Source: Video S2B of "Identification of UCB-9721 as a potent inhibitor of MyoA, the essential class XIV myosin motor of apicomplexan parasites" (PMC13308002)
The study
The authors study small molecules that act on TgMyoA, the motor that helps drive the gliding of this parasite. They use assays with purified motor, parasite and growth assays, docking models and targeted mutations of the motor.

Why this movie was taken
It belongs to a set of in vitro motility assays comparing wild-type and mutant motors. Here the recombinant TgMyoA carries the mutation R249A (arginine 249 changed to alanine), in the pocket where the compound is modelled to bind. There are no cells: purified myosin is adsorbed to a glass surface and fluorescently labelled actin filaments lie on it. The bright rods and dots are actin filaments; the myosin is not visible. No compound is mentioned for this video. Single panel, greyscale, 150 frames, 640 × 480 pixels. Frame interval and scale are not given.

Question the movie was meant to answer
How do actin filaments behave on a surface coated with this mutant motor?

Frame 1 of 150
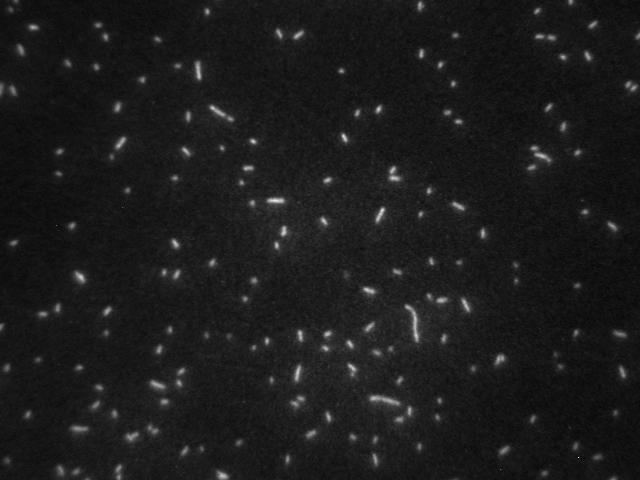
This is a stripped-down gliding system: R249A TgMyoA motors fixed to glass, with labelled actin filaments lying on top. In the parasite, MyoA is anchored beneath the plasma membrane and drives short actin filaments rearward; linked to surface adhesins, they push the cell forward. A working head binds actin, swings its lever arm as it releases phosphate and ADP, then lets go when fresh ATP binds. Because MyoA steps toward the barbed end, an active surface should slide each filament lengthwise, pointed end leading. Losing arginine 249 removes a charged side chain from the pocket where the compound is modelled to bind, so the assay first asks whether the mutant can still move actin at all.

At the start, well over a hundred filaments are in sharp focus, so most are held close to the surface, probably by myosin heads, although sticking to the glass or to inactive heads would look the same. Most are short rods or near-dots, and only a few are long enough to show a contour, one of them with a hooked end. They point in all directions, with no sign of flow alignment, and the bend may record a curved path or simply how the filament landed. One frame cannot separate gliding from static binding; displacement along the filament axis will.

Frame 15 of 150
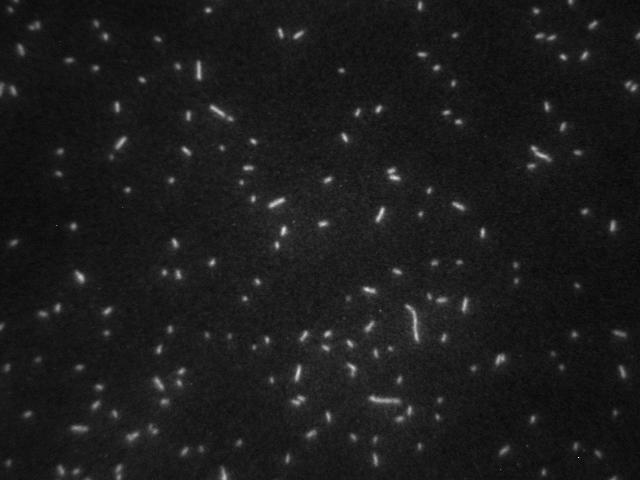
The R249A motors hold actin without visibly transporting it: over these frames the filaments stay where they were, and many short ones turn in place. Several rods swing through tens of degrees about nearly fixed positions, while neighbours barely change. Gliding would have carried each rod along its own axis, and I see no such sustained displacement.

Turning in place suggests attachment at one point or a small cluster, probably through a flexible myosin neck, leaving thermal motion to swivel the rod. The long, gently bowed filament fits this: its one end stays put while the other swings, straightening the filament. The long hooked filament keeps its place and shape, so it is probably pinned at several points; its bend is more likely from how it landed than from a curved path.

Heads that bind but do not cycle productively would explain this, but so could very slow stepping, damaged motors or sticking to the glass.

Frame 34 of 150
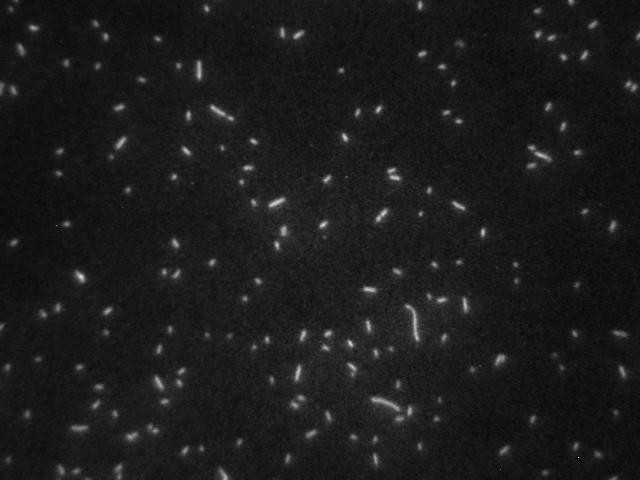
R249A MyoA still holds the actin without transporting it, and the motion now looks more like thermal wobble on a tether than slow stepping. Several short rods swing one way and then partly back around the same spot, while another turns to a new angle and stays there. Steady motor-driven sliding should instead build up displacement along the rod's axis.

The long, gently bowed filament is the clearest case: one end stays put while the free part sags to one side, then arches to the other. Brownian bending of a partly tethered filament would do this. Pushing by heads could also buckle it, but its held end does not advance. The hooked filament keeps its position and bend, as expected if it is held at several points.

Two small filaments show that tethers can fail. One very dim, dot-like filament jitters about and then is gone from one frame to the next, which fits escape into solution better than gradual bleaching. At the upper right, a short filament dims slightly and begins to leave its place. Nearly all the others remain, so attachment is long-lived at this timescale, but the frames cannot tell actin-bound heads from nonspecific sticking.

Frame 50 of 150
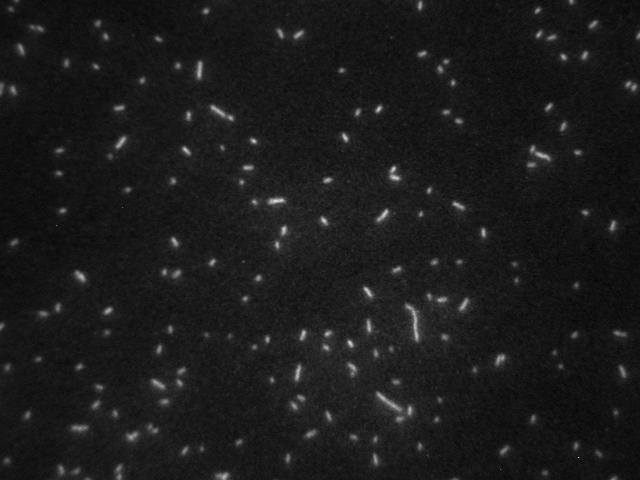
R249A MyoA's surface still tethers most actin without transporting it, but a few short filaments now change place. At the upper right, the short filament that had begun to leave its spot travels about three of its own lengths and comes to rest beside another. It is dimmer on the way, and its path bends sharply, first to one side and then back, so loose release and rebinding fits better than sliding along its axis. A short filament near the left edge also shifts by more than its own length.

The held filaments swivel in place. One rod above the hooked filament turns from nearly level to steeply tilted, swinging partway back on the way. The rod on the other side of the hooked filament flips its tilt back and forth within a few frames. These reversals favour thermal rotation over a directed push. The bowed filament stays arched at first, then straightens and tilts; the end that had been quiet now swings while the other half moves less, so its grip is not one fixed end. The hooked filament keeps its place and bend, apart from slight flexing.

The lasting pivots are informative. In other work, wild-type MyoA is a fast, single-headed motor that stays strongly bound for only about 1% of its cycle (PMC10185354), so a lone cycling head should soon let go. These tethers are therefore probably heads stuck in a strongly bound state, several heads clustered together, or nonspecific contacts. A crowding agent in the buffer could hold actin near the glass, but alone would not fix its pivot.

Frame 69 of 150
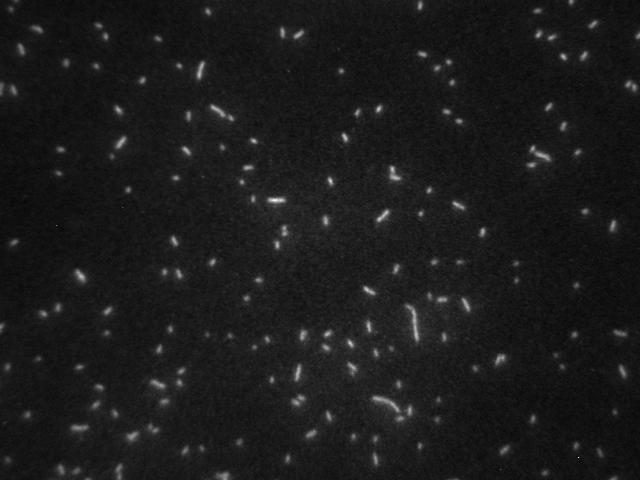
On the R249A MyoA surface, extra contacts seem to restrain actin rather than drive it. Several short rods still turn sharply in place, and the one beside the hooked filament flips its tilt early and then stays near its new angle. Most of the longer rods and the hooked filament hardly change. A longer filament should reach more heads, and working heads would slide it; here it is simply pinned, probably at two or more points.

The bowed filament is the exception: both of its ends move as it swings and arches again, and its steadiest stretch lies nearer the middle, so it is held loosely and not by one fixed end. Strong attachment points are therefore probably sparse, and low motor density remains a possible reason for the lack of gliding.

One short filament near the left edge, as bright as its neighbours at the start, turns dim and blurred late on, drifts and is almost invisible by the end. Lifting off the surface and out of focus explains this better than bleaching, so some tethers can release, whether they are heads or nonspecific contacts.

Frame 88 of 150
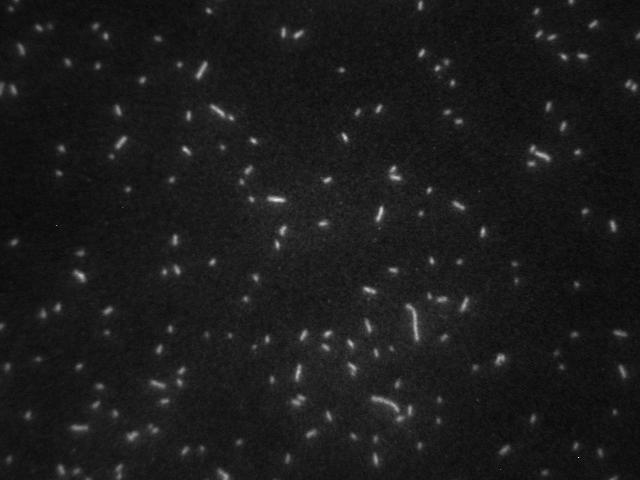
R249A MyoA still tethers actin without transporting it, and the surface can recapture a filament that has let go. Near the left side, a faint blur wanders away from where the lost filament was last seen, then sharpens abruptly beside a bright rod a few of its own lengths from there. It is most likely the same filament, loose above the focal plane and now rebound. While it is off the surface it drifts as an unheld filament would, so its change of place needs no motor.

The tethered rods again show rotational freedom. One rod left of the hooked filament swings from steep to strongly tilted and returns, while a short central rod turns from upright to level and then stays near that angle. The first fits thermal swivelling on a loose tether; the second could be diffusion or a new contact catching the rod. Neither travels along its axis.

The bowed filament nearly straightens and arches again with neither end advancing. Heads pushing continuously toward one end should eventually carry it forward, so thermal bending remains the better reading. Without a no-motor control, heads gripping the actin cannot be told from nonspecific sticking.

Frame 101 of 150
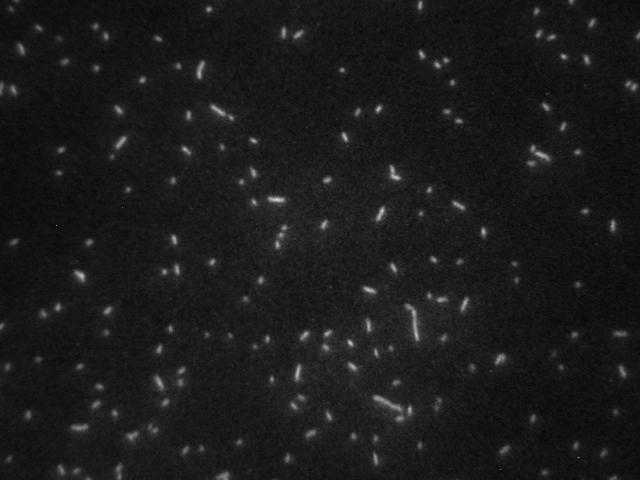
R249A MyoA still holds its actin without sliding it. The tethers differ mainly in how much rotation they allow. A central rod swings from nearly level to steep and keeps that angle, while one left of the hooked filament turns upright and then tilts back. The bowed filament straightens early and stays fairly straight to the end, without advancing. The hooked filament again keeps its place and bend, as expected for several anchor points.

Near the centre, two filaments that had overlapped for much of the movie, parting briefly several times, swing apart and stay resolved as two spots; breakage is not needed to explain them. On the left, the recently landed filament shifts by slightly more than its own length but stays on the surface, so its new hold is loose.

A clearer hop comes at the very end. A dot-like filament beyond the bowed one sits still, smears into a streak within a single frame, and next appears beside a neighbour more than its own length away. Release, fast movement and recapture fits this better than gliding, because it jumps after a long rest and most neighbours make no comparable advance.

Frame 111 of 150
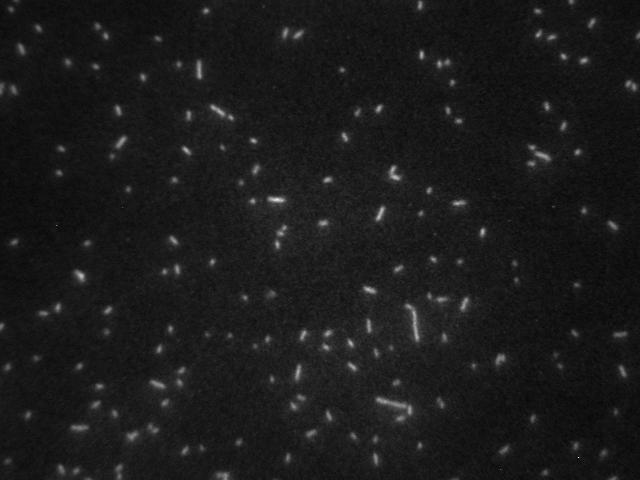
R249A MyoA still leaves most of its actin pivoting rather than gliding, and one tether now seems to be loosening. Up and left of the hooked filament, a short filament keeps its place at first, then drifts sideways by more than its own length and becomes dim and blurred by the end, while its close neighbour stays put and sharp. It is probably coming off a contact and moving out of the focal plane; whether it leaves or rebinds is not yet visible. The dot-like filament that hopped wavers at first and then settles against its new neighbour.

The held rods keep showing two behaviours. One above the hooked filament tilts, straightens and swings back repeatedly, as thermal swivelling would do. Another, farther up and right, turns level early and stays near that angle, perhaps because it made a second contact. The hooked filament keeps its place and bend.

The bowed filament arches briefly, then straightens at a flatter angle, and the end nearer the small upright rod reaches about a sixth of the filament's length toward it. Straightening and loosening of one contact can account for so small a shift. Working heads should give persistent lengthwise travel instead, and I see none.

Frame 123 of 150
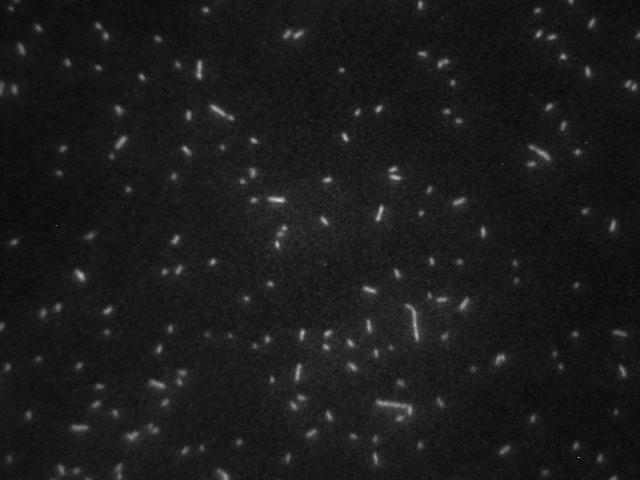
R249A MyoA's surface still holds most actin without carrying it, and the filament that came loose has been caught again. Up and left of the hooked filament, the short filament that is dim and blurred at the start soon sharpens and settles more than its own length from its original place. It probably let go of one contact and rebound to another nearby, so a filament can change tethers without leaving the surface for good.

The rod to the right of the hooked filament swings across upright and back again, as thermal swivelling would allow. A short central rod instead turns from level to tilted and keeps its new angle.

Near the upper right, a short rod moves by about its own length in several small shifts, swinging to many angles as it goes, and ends nearly upright. Driven sliding would follow the rod's axis, but its shifts do not, so stepping between loose contacts fits better. The bowed filament's near end comes to rest against the small upright rod and goes no farther. The hooked filament remains pinned, so access to more motors still produces no lengthwise travel.

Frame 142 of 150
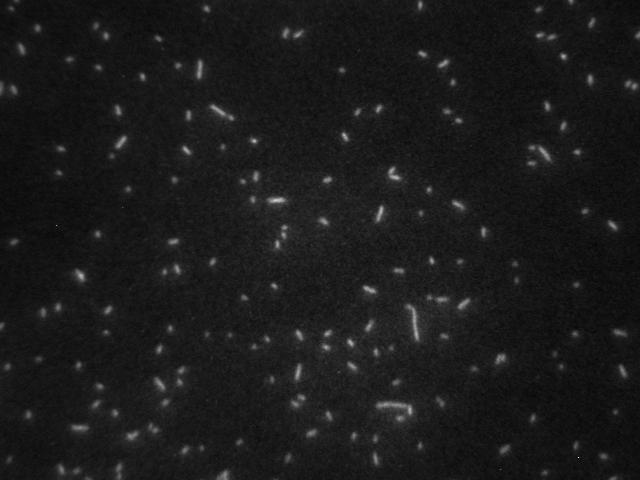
R249A MyoA still holds actin without producing gliding, and contacts between filaments now restrain them too. At the upper right, two short filaments that had been swivelling side by side abruptly line up end to end as one rod, which keeps its angle from then on. They may have annealed, or simply come to lie in line and been caught at both anchors; neither needs motor force. Nearby, a longer rod swings away from the small filament at its tip, so the two separate.

Near the centre, one of two neighbouring rods swings repeatedly, so the pair alternates between parallel and V-shaped. The rod above the hooked filament instead turns level early and stays there, as a restricted tether or new contact would allow. The hooked filament keeps its place and bend.

The wild-type motor filmed for the same set slides nearly all its filaments lengthwise, by about half the length of one of these short rods in each frame. Against that, the stillness here is a loss of transport and not how the assay normally looks. If the mutation is the cause, arginine 249 probably matters for the motor cycle itself, and a non-motile mutant could not show in this assay whether the compound loses its effect. A damaged or sparse motor preparation remains possible.

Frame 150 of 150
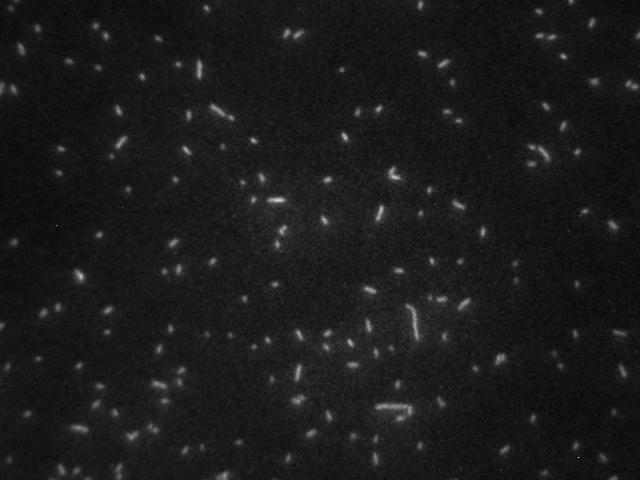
R249A MyoA ends the movie with most of its actin where it began, held without sliding. Left of the hooked filament, a short rod swings through upright to the opposite tilt, and another below it turns level early and keeps that angle. Swings in different directions about nearly fixed places fit thermal motion on local tethers. The bowed filament straightens while its end stays against the small upright rod, and the hooked one keeps its place and bend. The two short filaments that joined at the upper right keep their common angle. The wandering rod near them turns level and finishes more than two of its own lengths from where it started.

The mutant surface therefore retains actin but shows no productive transport over this recording. A typical filament shifts by less than a tenth of a short rod's length in the whole movie, while wild-type motor in the companion movie covers about half that length in every frame. Any stepping would have to be hundreds of times slower than normal.

Heads held in a strongly bound state could explain this: a myosin II mutant with slow phosphate and ADP release also binds actin long and hardly moves it (PMC5524339). Sparse or damaged motors and nonspecific sticking would look alike here. Blaming arginine 249 on the cycle requires ATPase and actin-release measurements on the same preparation.

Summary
Surface-bound MyoA heads should cycle on ATP, swing their lever arms and slide actin lengthwise, pointed end leading. The R249A surface instead mostly holds actin in place from frame 1 to 150. Many short rods swivel about local attachments, often reversing (frames 15–50), as thermal motion on a tether would produce. The hooked filament keeps its place and bend throughout, so it is probably held at several points. The bowed filament arches and straightens about a grip that is not one fixed end (frames 15–104), then shifts by about a fifth of its length and rests against a neighbour (from about frame 115).

A few short filaments change place by letting go and rebinding. One at the upper right moves about three of its lengths (frames 28–50). One near the left edge lifts out of focus at frame 63, drifts as a blur and lands again by frame 82. A dot near the bowed filament hops at frames 99–101, one up and left of the hooked filament moves over frames 106–116, and an upper-right rod moves over two lengths between frames 110 and 150. At frame 134 two short neighbours line up as one rod and stay so.

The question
On this R249A surface, actin filaments stay attached and stationary or turn in place; they do not glide. Over the whole movie a typical filament shifts by less than a tenth of a short rod's length. The wild-type motor in the companion movie moves filaments about half a short rod's length in every frame, along their axes, and the E275A mutant moves them slowly. The authors' legends give 4.6, 0.0 and 0.6 μm/s for wild type, R249A and E275A. "No displacement at all" would still be wrong, because several short filaments relocate, but they do so by hops and drift.

The movie therefore answers how the filaments behave clearly, but not why. Strongly bound heads, sparse or damaged motors and nonspecific sticking all remain possible. Very slow stepping would have to be hundreds of times slower than normal. Compound sensitivity is not tested.

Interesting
1. Some rods swivel while others stay fixed (frames 15–150), and the longest tend to turn least. This could reflect one versus several tethers. I am confident of the behaviour, not the cause. Varying motor density, with a no-motor surface, would test it.

2. The few filaments that relocate (frames 28–150) move about as far across their axis as along it, often dim or blurred on the way, whereas wild-type filaments move mainly along it. This favours release, diffusion and recapture over weak motor drive. Confidence is moderate, since such short rods give a rough axis and a slow residual flow is not excluded. Polarity-marked actin, with or without ATP, would settle it.

3. Most filaments remain attached throughout, although wild-type MyoA is strongly bound for only about 1% of its cycle (PMC10185354). In the malaria homologue a related pocket, where the inhibitor KNX-002 binds, is lined by Switch-1 and Switch-2, which link ATP to the motor's movements (PMC10261046); if arginine 249 lies in a similar place, its loss might stall the cycle, which is a guess. ATP-induced actin release, ATPase assays and removal of inactive heads would distinguish a blocked cycle from dead protein.

